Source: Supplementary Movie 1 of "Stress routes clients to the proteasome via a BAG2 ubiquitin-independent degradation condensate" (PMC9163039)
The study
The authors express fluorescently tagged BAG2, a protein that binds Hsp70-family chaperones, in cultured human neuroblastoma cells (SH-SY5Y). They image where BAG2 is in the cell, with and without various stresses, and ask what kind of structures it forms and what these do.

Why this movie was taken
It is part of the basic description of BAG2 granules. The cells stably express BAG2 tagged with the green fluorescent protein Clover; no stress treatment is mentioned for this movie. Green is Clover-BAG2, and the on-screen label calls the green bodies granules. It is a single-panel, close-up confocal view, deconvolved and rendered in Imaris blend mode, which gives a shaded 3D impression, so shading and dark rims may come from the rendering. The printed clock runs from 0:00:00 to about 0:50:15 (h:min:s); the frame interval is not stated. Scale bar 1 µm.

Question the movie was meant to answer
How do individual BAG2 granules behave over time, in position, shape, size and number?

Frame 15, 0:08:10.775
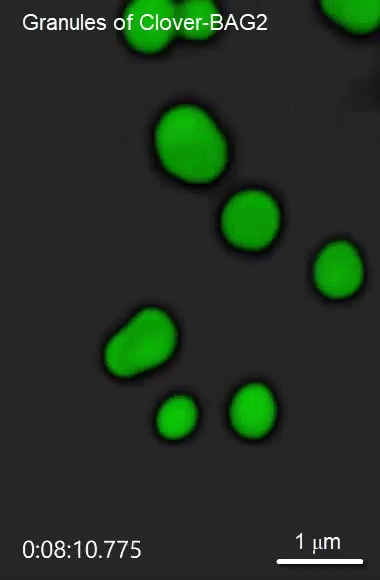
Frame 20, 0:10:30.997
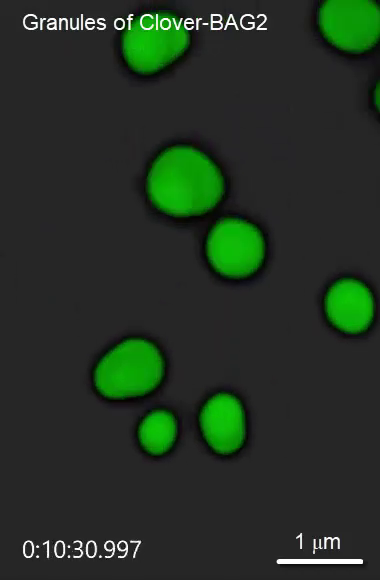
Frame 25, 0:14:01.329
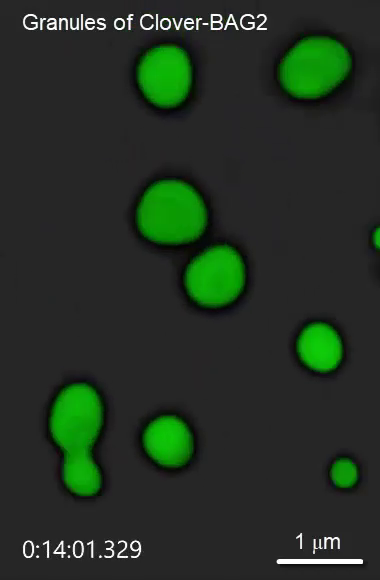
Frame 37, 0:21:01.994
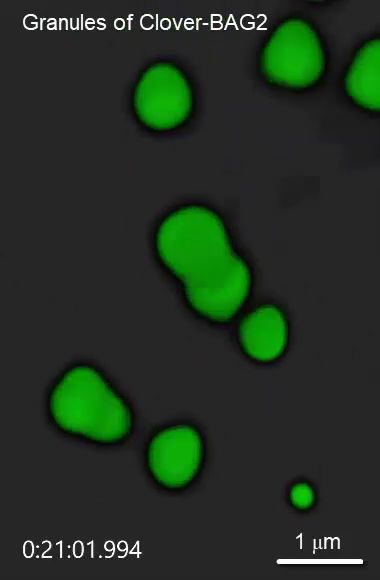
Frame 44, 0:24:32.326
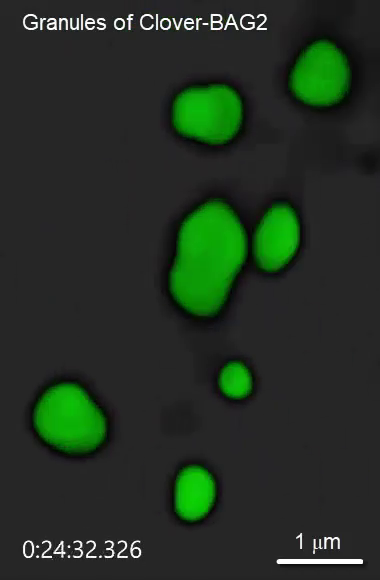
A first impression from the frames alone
Granules line up along a faint strand and the large body ends aligned with it, suggesting a shared track, tether or narrow channel. Seen: the field starts almost clean between granules. Weak mottling appears toward the upper right edge (a hint at 8:10, clearer from 21:01 to 28:02) and persists to the end. From about 28:02 scattered granules become a chain roughly along it: outer granule, large body and lowest granule are nearly in line at 36:13 to 40:18. The outer granule tapers along it at 44:24. At 50:14 the large body has swung back to this axis, and its end facing the strand fades rather than ending sharply. In this blend rendering weak signal shows as darker than background, as the halos do, so the strand is probably low Clover signal (inference). The chain could reflect a cytoskeletal track, a narrow cell process or organelle surface, or a dilute BAG2-rich band linking condensates.

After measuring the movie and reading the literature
Droplets fall into line along faint strand
In one close-up movie, scattered BAG2 droplets end up in a single-file chain along a faint strand; a narrowing strip of cell is the leading but unproven explanation, because another movie of the paper shows droplets lining up as two arms of one cell thin.

The observation is real in one field. Weak signal away from granules is below 0.33 um2 in all ten volumes up to frame 33 and above 0.6 um2 in all sixteen from frame 37 (21 min) on. It is drawn dark, and its colours mostly follow those of granule halos, so it is probably weak Clover. Granules tighten around one axis, from 0.73-1.10 um scatter to 0.23 um by 36 min. Number-matched draws from earlier volumes are that tight in 1-3% of cases at the late volumes checked. The large body's alignment is weak evidence: it swings to 11-13 degrees and returns in one final volume.

The cause is not settled. The decisive test in Movie 1 was whether tracked granules move toward the axis together while the chain forms. It was inconclusive: the slope was near zero for stricter linking and strongly negative only for the loosest linking. Steps were equal along and across the axis, which supports neither a track nor squeezing. Fusion and exit of off-axis granules may have left a linear remnant. There is no outline or cytoskeletal marker in this movie.

The best support for narrowing comes from Movie 3, where the cell edge is visible. In 2 of 2 processes with both measurements, width fell about two- to fivefold and scatter of the same condensates across the process fell by more than half: 0.73 to 0.32 um for five condensates and 1.64 to 0.77 um for nine, with little change along it. Both shifts came mainly between frames 39 and 51. No Tau was expressed. This is one cell, however, treated with arsenite, with no non-narrowing region for comparison. Movie 4 looks similar, with condensates beaded on a Tau bundle, but its scatter did not stay low after narrowing. The count is thus one supporting movie of four opened.

I put narrowing at about 0.4, microtubule attachment at 0.25 and fusion or exit at 0.2. Narrowing and attachment can coexist, because thin processes contain microtubule bundles.

The paper uses Movie 1 for motility and fusion and the arsenite experiment for clearance. It reports alignment and fusion along microtubules elsewhere, the nearest known result. What is left is modest: lining-up that accompanies process thinning without expressed Tau, in one cell. I found no statement of it in the passages read. Membrane and tubulin markers in the same cells, unstressed, with and without nocodazole, would separate the explanations.

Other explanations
1. Microtubule track or tether, about 0.25. For: the paper shows BAG2 condensates aligned and fusing on Tau-marked microtubules; Movie 4 shows them on a Tau bundle. Neutral to against: steps were equal along and across while the chain formed (0.186, 0.188 um rms, frames 37-63), with along-axis excess only later (0.207 vs 0.140, 12 steps). Sampling at 2 min cannot exclude attachment, and equal steps do not favour squeezing either. It may coexist with narrowing.
2. Off-axis granules lost by fusion or exit, leaving a near-linear remnant, about 0.2. For: whole granules fall from 7 to 4 by f63, fusion is frequent, and no reliable convergence of tracked granules was found. Against: number-matched draws are that tight in only 1-3%, although this null does not model fusion.
3. Strand is a rendering, deconvolution or compression artefact, about 0.08. For: faint, blocky, near threshold. Against: present in 16 of 16 late volumes, beyond halos, with similar colour relation.
4. ER surface or dilute bridge between condensates, about 0.07. For: later preprint on ER contacts. No ER marker here.

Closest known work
PMC9163039 (source; passages and figures opened) is nearest: same cells and protein, condensates aligned and fusing along microtubules. Differs: Tau expressed or stained, and alignment read as microtubule association. Left as new: measured loss of cross-axis scatter as process width falls without expressed Tau, in one cell, and the unlabelled strand in Movie 1. It cites earlier work by the group on BAG2 along microtubules; my searches did not find that paper.
PMC13142436 (preprint; passages opened): BAG2 condensates along microtubule-defined trajectories under MG132 and contacting ER tubules; differs in treatment and markers, geometry not found in those passages.
PMC8664194 (passages opened): CLIP-170 condensates deform and fuse and interact with the microtubule tip network; different protein, no narrowing process in those passages.
PMC10625159 (search opening only): FMRP condensates carried by microtubule motors in axons.
Searches for condensates ordered by process geometry gave no match in titles or openings; that is a limited search.

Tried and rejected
Halo only: rejected by area beyond 0.21 um and its time course. Falling granule number alone: not favoured by the number-matched null, but not excluded, because the null ignores fusion. Step anisotropy: isotropic while the chain forms, which I first read as favouring squeezing; it is neutral. Direct squeeze test in Movie 1: inconclusive and dependent on link distance. Movie 4 scatter: not supportive, noisy segmentation. First Movie 3 width measure: left-hand columns contaminated by the label, replaced by local half-height widths at x 130-170 and 600-680. Automatic tracks in the upper-left process: none survived all frames.

